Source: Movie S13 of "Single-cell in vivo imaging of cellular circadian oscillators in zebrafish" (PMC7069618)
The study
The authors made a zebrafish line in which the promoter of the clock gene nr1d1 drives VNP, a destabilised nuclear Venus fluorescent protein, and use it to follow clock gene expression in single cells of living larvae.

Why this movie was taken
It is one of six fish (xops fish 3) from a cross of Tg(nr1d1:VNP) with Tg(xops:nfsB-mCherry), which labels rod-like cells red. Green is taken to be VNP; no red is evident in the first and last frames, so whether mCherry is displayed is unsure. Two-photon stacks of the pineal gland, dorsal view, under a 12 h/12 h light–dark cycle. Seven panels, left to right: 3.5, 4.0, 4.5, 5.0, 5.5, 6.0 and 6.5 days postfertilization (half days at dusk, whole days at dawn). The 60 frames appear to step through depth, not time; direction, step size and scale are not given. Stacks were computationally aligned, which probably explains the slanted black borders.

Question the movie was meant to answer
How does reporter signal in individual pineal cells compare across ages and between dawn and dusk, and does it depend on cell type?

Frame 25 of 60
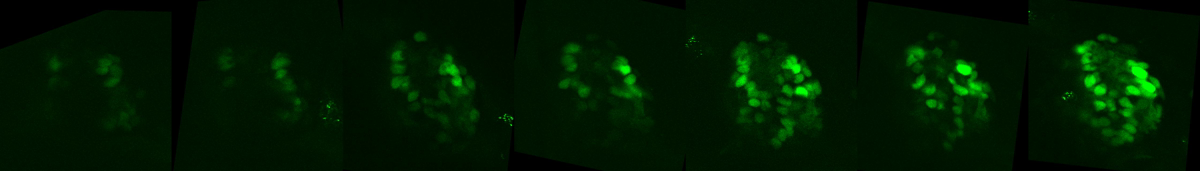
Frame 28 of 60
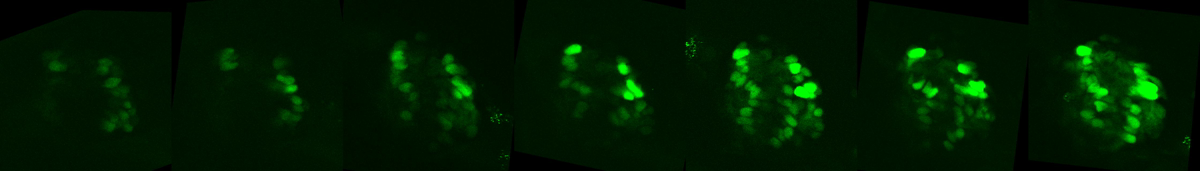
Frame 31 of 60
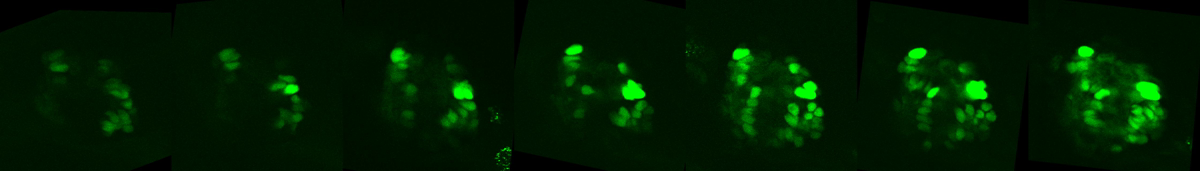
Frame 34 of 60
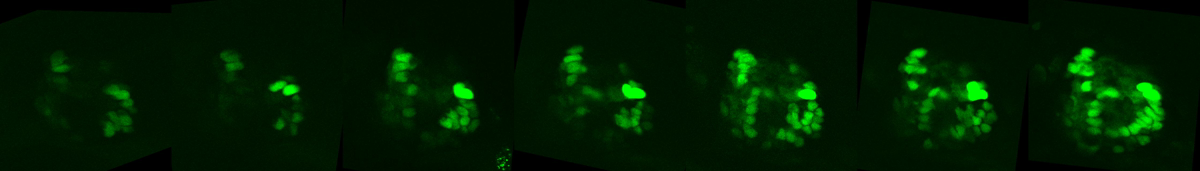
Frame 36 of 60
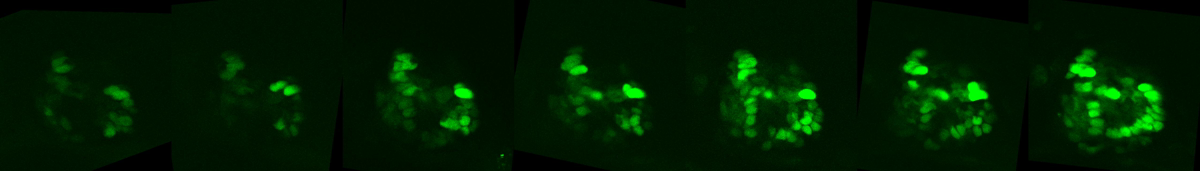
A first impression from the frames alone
High-output clock cells often occur as touching doublets. Seen: two adjacent near-clipped nuclei recur at several separate places in the ring: the flank (frames 33-36), corner (36), bridge (42-45) and deep flank (48-51). At 4.0 days, paired bright nuclei already lie at the flank (about 31-34) and bridge (about 42-45). Their immediate neighbours are often only moderate. The first dominant nucleus (frame 13) and the upper corner nucleus look single, so pairing is not universal. Inference: doublets could be sister cells that inherit a shared promoter state or subtype, or neighbours coupled by contact or gap junctions. The notes treat each pair separately and do not consider a common pairing rule.

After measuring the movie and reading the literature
Touching bright clock cells: pairing not shown
Very bright clock-reporter cells do sit side by side in the fish pineal gland, but in six fish a strict count found only slightly more contacts than chance, so a tendency to form pairs is not shown and its cause is untested.

Two tests the claim needs could not be run: lineage tracing, and cell identity from mCherry, which is not visible here. One measure also went against my reading, the strict contact count by fitted amplitude.

The larval pineal is a packed ring of photoreceptors in which a few cells carry far more nr1d1 reporter than the rest. The first reader's examples exist. At 6.5 dpf bright neighbours lie at the flank, corner, bridge and deep flank; three of these four sites already show pairs at 4.0 dpf. The bridge pair is probably two distant nuclei joined by an extension. Brightness rank is stable over days.

The general claim, that high-output cells tend to form doublets, is not established. In a crowded ring some bright cells touch by chance, and clipping enlarges them (6,518 ceiling voxels at 6.5 dpf; the authors report saturation in 5-10% of cells in this dataset). I segmented six xops fish at two ages. Counting every geometric neighbour, bright contacts exceeded shuffled means in 12 of 12 fish-ages, 1.8-1.9-fold, against 1.10-1.16 in re-rendered images. Counting only laterally separated nuclei, the excess was 1.21 and 1.15 by core brightness (7 of 12) and 1.02 by local contrast (5 of 12), but 1.29 and 1.47 by fitted amplitude (9 of 12).

A positive control shows what this can exclude. By core brightness, pairing of all bright cells would give 1.89 and 1.65; pairing of half gives 1.36 and 1.30, and the observed values fall within that range. The 6.5 dpf value also sits slightly above the no-pairing range. Universal pairing is therefore unlikely, but partial pairing or modest clustering remains possible. Two-cell groups were mostly at or below chance, with two exceptions (11 vs 6.1; 20 vs 14.3), and that count detects planted doublets poorly.

Mechanism is untested. Twelve-hour changes in touching pairs were uncorrelated within error, one comparison leaning positive; this weakly opposes coupling. In the same organ, sister photoreceptors predominantly activate BMP at different times, promoting different subtypes (PMC6372210), which runs against like sisters.

The source paper relates brightness to cell type, with rod-like cells higher. I found no neighbour analysis in the text, figures and replies I examined. Fig 2f shows grouped marker-positive cells, so subtype patches are the main surviving alternative, at about 30%. The authors' position tables would be the direct test.

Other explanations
(1) Subtype patches (local groups of high-baseline cells), about 30%. For: the AGAINST list above; bright cells often join groups of three or more (16 vs 11.9 at 5.5 dpf; but 12 vs 14.0 at 6.5, where they merge into fewer groups); rod-like cells have higher baseline; Fig 2f shows grouped marker-positive cells in one example per marker. Against: local contrast 1.02x; cell identity untested because red is not visible (maximum 66).
(2) Sister cells sharing a state or subtype, about 6%, untested. For: most pineal photoreceptors come from fate-restricted progenitors (PMC6372210); two scattered two-cell-group results (p=0.028 and 0.07). Against: sisters there predominantly differ in BMP timing; most two-cell counts are at or below chance, although that count is a weak detector (planted doublets give only 1.01-1.48x).
(3) Contact or gap-junction coupling, about 4%, untested directly. For: neighbours resemble each other in level. Against: 12 h changes of touching unclipped pairs correlate at -0.11 to 0.15; the 4->5 comparison, 0.146+/-0.083 (133 pairs), leans the other way. Common light drive and 12 h sampling make this weak.
The rivals can coexist; numbers are for the dominant cause.

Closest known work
Nearest: PMC7069618 (source, opened): same cells and movies, cell-type baseline differences, no neighbour statistics seen.
Nearest on mechanism: PMC6372210 (opened in passages): same organ, lineage and subtypes; sisters usually activate BMP at different times; no clock reporter, earlier stages.
PMC7425987 (opened in passages): heritable component of circadian period in human clonal lines; period in culture, not reporter level or contact.
PMC6299096 (abstract only): sister similarity in cell-cycle times, not explained by proximity.
Left as new: only a possible modest clustering of bright nr1d1 cells, not established.

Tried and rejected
First detections with a 14 px contact limit missed some named bright pairs; top-15% contacts were 0-9 per fish-age. A 9-14 px saddle test gave 0.83x, 1.57x (p=0.03) and 1.22x at 4.5, 5.5, 6.5 dpf, but found only 2 bright-bright pairs in the main fish at 6.5 dpf, so it was replaced; its 5.5 dpf result goes against my reading. Lateral-only neighbour correlation averaged 0.34, above nearly all rendered nulls. Block shuffles did not remove the loose excess, so a broad gradient is not its cause. 4.0 dpf brightness on the 6.5 dpf map gave 122 vs 61.6 loose contacts. LIMITS: rendered fits explained 60-69% of variance in the one panel where this was measured; z spacing (1.5 px) is assumed; the positive control covers core brightness only, not local contrast or fitted amplitude, and used a slightly narrower kernel; I did not confirm that the strict filter keeps each of the four named pairs; many thresholds tried without multiple-testing correction.

